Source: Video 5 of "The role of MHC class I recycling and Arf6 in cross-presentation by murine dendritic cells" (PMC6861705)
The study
The authors examine how MHC class I molecules travel inside mouse dendritic cells, and whether the small GTPase Arf6 has a part in this traffic and in presenting antigens taken up from outside the cell.

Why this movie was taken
It is part of live imaging of the mouse dendritic cell line DC2.4 expressing Arf6 fused to mCherry (taken to be the red channel). The cells were given immune complexes made of an anti-ovalbumin antibody and DQ-OVA (taken to be green), a self-quenched ovalbumin whose fluorescence rises as it is degraded. The paper does not state the channel colours for this file. A single cell is shown, cropped from Video 3, which continues the recording of Video 2. Live imaging used a single z position on a spinning disk confocal, at 37°C, one picture every 30 s. The printed clock runs from 26:00 to 39:30 (min:sec). There is no scale bar.

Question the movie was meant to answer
Where are the immune complexes and Arf6 relative to each other over time, and does either one change position?

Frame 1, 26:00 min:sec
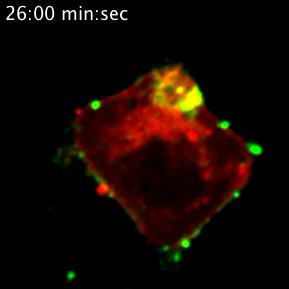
This is one DC2.4 dendritic cell meeting antigen bound to antibody. In dendritic cells generally, Fcγ receptors bind and cluster such complexes, actin-driven membrane movements gather and engulf them, and endosomal proteases cut the antigen; some of it can end up as peptides on MHC class I, which is cross-presentation. Arf6, a GTPase that in its GTP-bound form associates with the plasma membrane and recycling endosomes, helps control cortical actin and the return of cargo to the surface. The movie asks whether Arf6 and the complexes meet and move together.

By 26 min the cell is already polarized. DQ-OVA is concentrated in a mottled cap at one end, where it overlaps Arf6, probably in folded surface membrane, newly formed endosomes or both; one optical plane cannot separate these. The cap's strong DQ-OVA signal could reflect crowding, degradation or both. Other complexes still sit as separate spots along the plasma membrane, and one lies free of the cell. Arf6 outlines the cell edge and fills a zone between the cap and a dark area that is probably the nucleus, perhaps including recycling endosomes. Scattered Arf6 spots, and a rounded Arf6-rich bulge on one flank, contain little DQ-OVA, so the two only partly coincide.

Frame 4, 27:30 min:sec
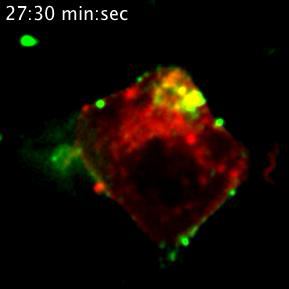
Arf6-bearing membranes are being remodelled quickly while the main antigen store stays put. In the flank beside the nucleus, an Arf6 strand briefly links an inner spot to one near the plasma membrane, bows into a beaded arc, and by 27:30 is a scatter of separate spots. This fits tubular-vesicular recycling endosomes, which in other cells carry Arf6 (PMC8353527), although membranes crossing the single focal plane could look similar. These structures carry little DQ-OVA; one faint DQ-OVA spot now lies among them, too briefly to call uptake.

The DQ-OVA cap keeps its place and its overlap with Arf6, so it is a stable compartment or fold. The two surface complexes flanking it, however, both shift toward it, so the gap between them narrows by about a tenth in the first minute; cortical flow could carry their receptors, or the cap end could be contracting. The tail complexes hold their positions, probably tethered by Fcγ receptors, and a large one on the flank is gone within 30 s, either detached or out of plane. On the opposite flank, a compact complex appears at the edge of the small DQ-OVA tuft at 27:00, and by 27:30 a diffuse patch spreads around it, perhaps a loose aggregate drifting in or complexes on a thin membrane veil.

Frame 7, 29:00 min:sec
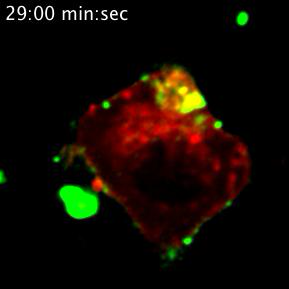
The cell keeps its antigen cap in place while reshaping Arf6 membrane elsewhere. The diffuse DQ-OVA patch clears within 30 s, so most of it was probably loose material drifting past; left behind is a thin Arf6-bearing protrusion with weak DQ-OVA and a complex persistently near its tip, consistent with a ruffle or filopodium-like extension holding antigen. A much larger aggregate then appears beside the Arf6-rich bulge between 28:30 and 29:00. The bulge was there beforehand, so it is not a response to the aggregate, and no Arf6 cup is visible around it.

At the base of the cap, a DQ-OVA patch becomes more distinct from the main store, on the nuclear side. It may be an endosome separating inward, or one entering focus. On the flank, Arf6 spots give way to short strands and outline small dark spaces near the membrane, possibly vacuoles or membrane folds. One surface complex slides along this edge, away from the cap, while others stay tethered.

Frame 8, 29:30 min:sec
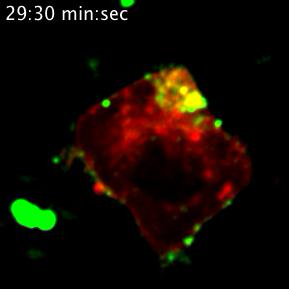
The cell does not hold on to the large aggregate: within 30 s a two-lobed mass, probably the same one turned, lies well clear of the membrane. The earlier contact was therefore probably chance proximity, without enough Fcγ receptor binding to anchor it. The Arf6-rich bulge remains, with small complexes beside it on the plasma membrane, so this stretch of surface keeps small complexes even as the large one leaves. The nearby protrusion and the complex near its tip also persist, which favours tethering there.

On the opposite flank, the Arf6 strands fade and a compact Arf6-rich body now sits just inside the membrane. Recycling tubules may have gathered or fused, or a membrane fold may have entered the focal plane. A surface complex lies close to it, but the body itself has little DQ-OVA, so there is no sign of uptake there.

The antigen cap stays put, and the patch at its base has not moved further inward, which weakens the idea of an endosome travelling toward the nucleus.

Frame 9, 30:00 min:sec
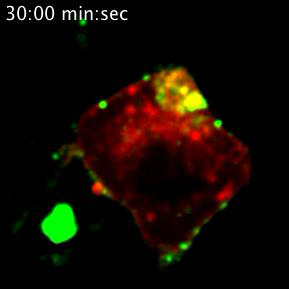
The cell keeps several surface complexes tethered while they shift together. Along the flank with the compact Arf6 body, three complexes each move a short way toward the end opposite the cap, and one on the other side of the cap also slips away from it. Bound receptors could be carried by cortical actin flow, but the tail end shifts slightly too, so a change in cell shape may explain part of this. The complex beside the thin protrusion shifts slightly along with it, further support for tethering.

Arf6 membranes keep rearranging: the compact body lengthens beside the plasma membrane, and new Arf6 spots appear under the membrane near the cap and in the tail. These could be recycling endosomes moving or entering the focal plane; they show little DQ-OVA, so they give no evidence of carrying antigen.

The cap stays put, and the patch at its base fades in place rather than travelling inward. The large aggregate tumbles free, unattached to the cell.

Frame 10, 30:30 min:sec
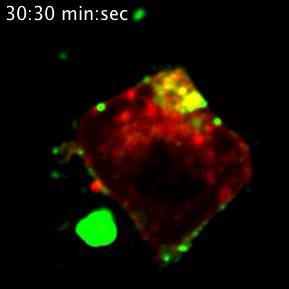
The cell keeps its bound antigen in place while Arf6 membranes turn over nearby. The shared drift of surface complexes has nearly stopped, with most now moving only slightly, so it was probably a brief shape adjustment rather than sustained cortical flow. The complex beside the thin protrusion shifts toward the cap end while the protrusion's base holds, as if still tethered to flexible membrane.

The compact Arf6 body on the flank becomes rounder and dimmer, and the Arf6 spot in the tail disappears; either recycling membranes dispersed or they left the focal plane. Neither gained clear DQ-OVA.

In the cap, DQ-OVA and Arf6 overlap more strongly away from the brightest store, perhaps through local membrane folding or a slight focus change. The patch at its base reappears as a compact spot in nearly the same place, so its earlier fading was not loss; it may be a stationary endosome.

The large aggregate drifts back toward the tail-side flank but does not touch it, and no Arf6-rich extension reaches out to it.

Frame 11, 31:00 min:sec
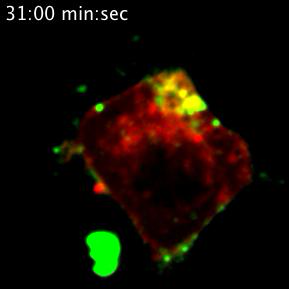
The cell keeps its attached complexes while unattached ones come and go, which sharpens the case for tethering. The complexes beside the cap, at the tail and next to the thin protrusion barely move, whereas a free one just beyond the protrusion vanishes and others appear around the cell. The large aggregate turns and drifts away from the flank, again without an Arf6-rich extension following it.

Two faint DQ-OVA spots lie inside the tail outline, without clearly matching Arf6 spots. A similar pair was already there at 29:30 and 30:00 and was lost at 30:30, so these are probably the same structures returning to the focal plane rather than new arrivals. They could be small endosomes with little Arf6, or complexes on the membrane above or below; their route in was not seen, so this is not evidence of uptake.

Arf6 membranes keep turning over: the bright spot under the membrane near the cap disappears, and the compact flank body becomes more diffuse while small spots show nearby. The cap and its overlap with Arf6 persist, and the patch at its base dims again in place, so its brightness probably varies with focus.

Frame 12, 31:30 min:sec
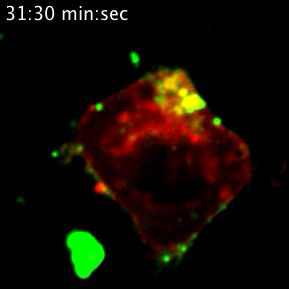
The cell redistributes Arf6 membrane around the nucleus while its antigen stays anchored. Between the cap and the nucleus, patchy Arf6 signal becomes a more continuous band curving along the nuclear border, with a compact spot set apart from it. Recycling endosomes clustering or linking into tubules could do this, as could a small change in the optical section. The band shows little DQ-OVA, so the antigen store does not visibly feed into it.

A dark space sharpens beside the cap, perhaps a vacuole that excludes both labels. A small Arf6 spot now lies next to the complex on the shoulder beside the thin protrusion, but does not surround it, so this is contact at most, not a phagocytic cup.

The two faint DQ-OVA spots inside the tail outline persist with only slight movement, which makes them more likely cell-associated than passing debris, though still not proven internal. The large aggregate drifts further away, and a free complex appears beyond the cap without touching it.

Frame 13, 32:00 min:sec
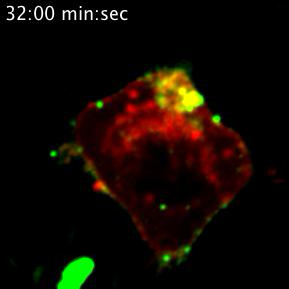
A compact DQ-OVA spot now stands out inside the cell outline, between the nucleus and the tail, where only two faint ones lay before. One of those may have moved about a tenth of the cell's length toward the nucleus and come into better focus, or this may be a different complex. An antigen-carrying endosome would fit, but so would a complex on the membrane above or below, and brightening within 30 s is more easily explained by focus than by DQ-OVA degradation. A new, dim Arf6 spot lies nearby but stays separate from it.

The Arf6 band along the nucleus now has several rounded spots on its outer side, one next to the dark space beside the cap, and a separate spot appears in the opposite flank. Recycling tubules probably broke into vesicles or moved through the plane; these spots carry little DQ-OVA. The cap and its tethered neighbours stay put, while the large aggregate drifts further away.

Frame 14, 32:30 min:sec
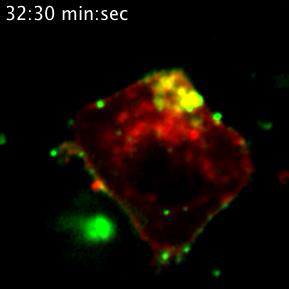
The cell's thin protrusion now forms a clearer Arf6-bearing arch from the plasma membrane to the complex at its tip, and that complex has hardly moved. This is the best support so far that flexible membrane tethers it, although nothing shows it being drawn in.

The compact DQ-OVA spot between the nucleus and tail persists, so it was not a passing flicker, but it steps slightly back toward the tail. That argues against steady transport toward the nucleus and fits either a jiggling endosome or a complex on membrane above or below. The dim Arf6 spot nearby barely moves and stays separate from it.

Several Arf6 spots outside the nuclear band, and the one in the opposite flank, fade or blur, as expected of short-lived recycling membranes or ones leaving focus. In the cap, DQ-OVA looks stronger beside the brightest store, within its earlier fluctuations. The large aggregate, now blurred, drifts back toward the tail-side flank; a gap remains, and the Arf6-rich bulge does not extend toward it.

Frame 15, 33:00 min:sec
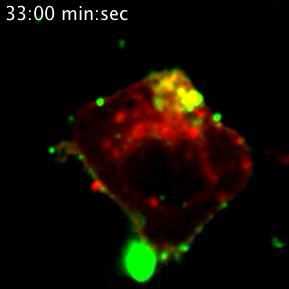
The large aggregate now meets the cell: within 30 s it moves from beyond the flank to press against the tail-side plasma membrane, close to the small complexes already held there. It looks compact and bright, probably because it turned and came into focus rather than because DQ-OVA was suddenly degraded. The tail shows no Arf6 enrichment or cup around it, and the Arf6-rich bulge stays put, so this is contact, with Fcγ receptor binding still to be tested by whether it stays. Just along the membrane, a weak DQ-OVA patch brightens while Arf6 there barely changes. A membrane fold should have raised both, so glare from the aggregate or a dim antigen-containing compartment fits better; a trace was there before contact.

Between nucleus and tail, the DQ-OVA spot dims and shifts back toward the nucleus, as if wandering rather than being transported. The Arf6 spot brightens beside it, yet the two remain separate. Another Arf6 spot appears at the cap's base, while the antigen cap and the complex at the protrusion's tip barely move.

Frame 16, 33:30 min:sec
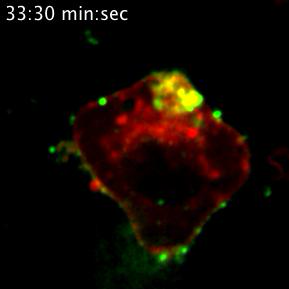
The cell does not hold the large aggregate at the contact site. Within 30 s its compact body is replaced by a faint haze beside the tail, so it has probably moved out of the focal plane rather than been engulfed, and loose attachment out of plane remains possible. The small complexes at the tail keep their places, so this membrane still tethers small antigen. The nearby DQ-OVA patch dims as the aggregate leaves, as glare would. It may also be a real compartment, because an earlier recording of this cell shows a dim DQ-OVA patch in the same flank, where a bound complex had lost its brightness; no phagosome is seen forming here.

Along the tail membrane, Arf6 now forms a clearer band beside the small complexes without surrounding them. This could be local recruitment after contact, but a flatter edge coming into focus would look the same.

Between nucleus and tail, the Arf6 spot disappears while its DQ-OVA neighbour persists, shifted slightly back toward the tail. Their separate fates suggest that they were different structures, not one Arf6-bearing antigen endosome. The antigen cap stays anchored.

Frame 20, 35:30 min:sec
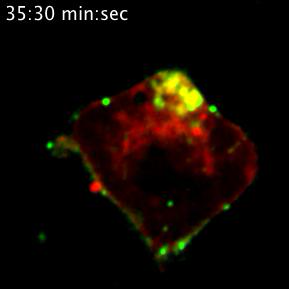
Antigen signal grows inside the anchored cap: the DQ-OVA-rich part spreads over these two minutes while Arf6 there does not rise, so degradation or denser packing of antigen is more likely than extra membrane. The complexes on either side of the cap also draw closer to it. The concave tail flanks straighten and the opposite flank bulges slightly, perhaps through cortical remodelling, and a faint Arf6-bearing tip appears beyond the tail complexes by 35:00. The haze clears, arguing against lasting attachment of the large aggregate. At 35:00 a compact aggregate touches the other tail flank but is gone 30 s later.

The weak DQ-OVA patch inside the tail flank brightens again at 35:30 with no aggregate beside it, which favours a dim antigen-containing structure over glare. At the cap's base, two Arf6 spots flank the DQ-OVA patch: a small one seen since 33:00 and a brighter one, on the nuclear side, present since 26:00. The patch edges toward the brighter spot and touches it by 35:30, so long-lived Arf6 and antigen compartments now adjoin, without proof of exchange. Other Arf6 spots fade or give way to strands. In the flank on that side, a thin strand weakly carrying both labels runs inward from the plasma membrane at 34:30 and again at 35:30, perhaps a tubule with antigen. The dark space near the cap changes shape, favouring a vacuole. The DQ-OVA spot between nucleus and tail drifts mostly sideways, and a second one appears near the tail.

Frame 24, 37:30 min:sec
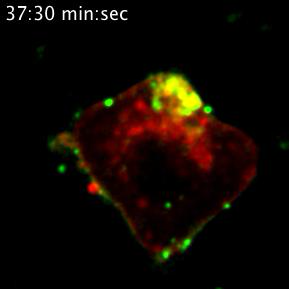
Antigen and Arf6 meet at the base of the cap. The DQ-OVA patch keeps shifting away from the main store toward the Arf6 spot that had stood on its nuclear side since 26:00; they touch at 36:30, and at 37:00 a single spot carries both labels, with no separate Arf6 spot left. By 37:30 it is more diffuse but still doubly labelled. Fusion of an antigen endosome with an Arf6-bearing one would fit, although overlap along the optical axis is not excluded.

The complex at the protrusion's tip dims at 36:30, a larger aggregate touches the tip at 37:00, and by 37:30 only a weak trace remains there while a separate complex lies free nearby. The collision may have pulled it off, but an earlier recording of this cell shows the tip complex fading and returning without a collision, so it may just have tilted out of the focal plane. The protrusion and the complex near its base remain, and an Arf6-bearing bump stands out on the membrane between protrusion and bulge.

The dark space beside the cap vanishes by 36:00; if a vacuole, it collapsed, moved or left focus. Other Arf6 spots gather into a thick body beside the nucleus, consistent with recycling membranes clustering. DQ-OVA keeps spreading within the cap, the complexes beside it edge closer, and the tail's thin Arf6 tip disappears.

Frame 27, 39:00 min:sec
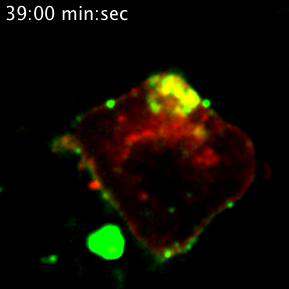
The cell keeps its antigen cap in place, and DQ-OVA signal in it continues to rise slowly, while Arf6 membrane beside the nucleus breaks up. The thick Arf6 body first loses its link to the perinuclear band, then becomes a loose cluster of spots by 39:00, so its gathering was brief, consistent with recycling tubules fragmenting or leaving focus. Closer to the cap, the small spot carrying both DQ-OVA and Arf6 persists and stands out more clearly. Its two labels have stayed together since 37:00, which makes an antigen-containing Arf6 endosome more likely than a chance crossing, though optical overlap remains possible; it hardly moves over this interval.

The protrusion keeps a weak DQ-OVA trace at its tip, as it would if the complex sat just out of focus; the nearby free complex is gone by 38:00, so detachment also remains possible. A large aggregate passes near the tip at 38:30, and another sharpens from haze beside the tail-side flank at 39:00; neither draws an Arf6-rich extension. Beyond the opposite flank, a curved Arf6 fragment appears again, as it did at 27:30 and around 33:30, probably a membrane fragment outside the cell that drifts through the plane rather than a new protrusion. The DQ-OVA spot near the tail dims and shifts slightly tailward, still without sustained transport toward the nucleus.

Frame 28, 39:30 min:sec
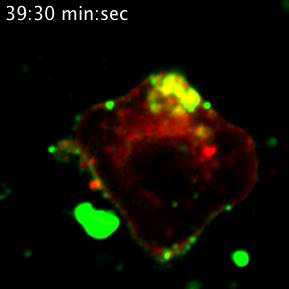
The cell ends the recording with its antigen still anchored and its Arf6 membrane still rearranging. Beside the nucleus, the loose cluster of Arf6 spots becomes one compact, brighter body with a faint trail, so the breakup at 39:00 was not a lasting dispersal; recycling membranes probably regrouped, or a different part entered focus. The perinuclear Arf6 band becomes more diffuse, while the small spot carrying both labels near the cap persists.

The plasma membrane curves inward on both sides of the cap and along the tail flank, yet bound complexes keep their places, which suggests cortical remodelling around tethered antigen. A complex again sits at the protrusion's tip, almost as bright and nearly where the earlier one sat, so it is probably the same complex back in the focal plane rather than a new capture. The large aggregate turns and slides along the flank without Arf6 gathering toward it.

Over the whole movie, Arf6 and DQ-OVA overlap stably in the cap, where DQ-OVA brightens as Arf6 signal slowly falls, probably through bleaching. Most mobile Arf6 membranes carry little antigen; the main exception is the spot at the cap's base that gained both labels at 37:00. Uptake was not seen, and the only sustained shift of inner antigen was that spot's slow, short move from the cap toward the nucleus.

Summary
Dendritic cells generally bind antibody-coated antigen through Fcγ receptors, engulf it and degrade it. An earlier recording of this DC2.4 cell (0 to 25:30) shows how its antigen cap arose: complexes bound to a large Arf6-bearing ruffle, which shrank back and left them gathered at its base. From 26:00 to 39:30 the cap keeps its place and its overlap with Arf6. Its DQ-OVA signal rises by about 40%, mostly after 33:30, while Arf6 there falls by about 20%, a loss also seen in other cells and probably due mainly to bleaching. Small complexes stay attached to the plasma membrane. Aggregates touch the tail (33:00, 35:00) and the protrusion tip (37:00) and are gone within 30 s, without a visible Arf6 cup. The tip complex fades by 37:30 and is there again at 39:30, probably because it left and re-entered focus. Arf6 membranes change within 30 s to a few minutes: spots, strands and a perinuclear band (31:30 to 33:30) form and fade, and a compact body stands beside the nucleus at 39:30. One Arf6 spot near the cap is exceptional, lasting from 26:00 to 36:30. The cell also changes shape slowly, mainly at its tail.

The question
The movie answers it partly. Immune complexes and Arf6 overlap persistently in the cap (26:00, 30:00, 33:30, 39:30), and elsewhere they largely separate: Arf6 spots near the nucleus carry little DQ-OVA, and most surface complexes are not enriched in Arf6. In the paper's movie of a cell fed soluble DQ-OVA, the antigen instead builds up within the central Arf6 cluster, so peripheral separation is not simply how this reporter always looks. Both labels change position. The cap hardly moves, but the two complexes flanking it approach each other by about a quarter. A DQ-OVA patch at the cap's base shifts slowly toward the nucleus (28:30 to 39:30, about 7% of the cell's length) and merges in the image with the long-lived Arf6 spot at 37:00, keeping both labels to the end. A DQ-OVA spot between nucleus and tail only wanders (32:00, 33:30, 39:30). One optical plane cannot show whether overlap means a shared compartment, whether complexes are internal, or whether vanished structures left focus. The channel assignment is also inferred.

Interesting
The meeting of the DQ-OVA patch with the Arf6 spot at 37:00 is the clearest candidate here for antigen entering an Arf6-bearing endosome. I am moderately sure they came together and unsure that they fused. Fast z-stacks, and a membrane marker that mixes on fusion, would test it.

Complexes beside the cap creep toward it in two phases, 26:00 to 27:30 and after 33:30. Cortical actin flow may gather bound receptors, as a continuation of the earlier ruffle retraction. I am fairly sure of the shift, but not of its cause, since the cell also changes shape. Tracking in 3D with an actin marker, with and without actin or myosin inhibitors, would help.

The rise of DQ-OVA in the cap could report continuing degradation. The two flanking surface complexes do not brighten over the same time, which argues against a general gain in detection, but crowding or local focus remain possible; confidence is moderate. A non-quenched ovalbumin alongside DQ-OVA, with and without protease inhibitors, would separate these.

The largest aggregates do not stick in this movie, yet size alone does not prevent binding: in the earlier recording, a complex nearly as wide as the aggregate that met the protrusion tip stayed on the tail flank from 1:00 to 20:00, then dimmed into a patch there. In macrophages, Fcγ-receptor cups form in 2 to 3 min (PMC7948798), and active Arf6 peaks within 2 min of the start of phagocytosis (PMC6539230), so contacts lost within 30 s may be too brief to show recruitment. Labelling antibody and surface receptors, and blocking the receptors, would test whether binding is limited by either.

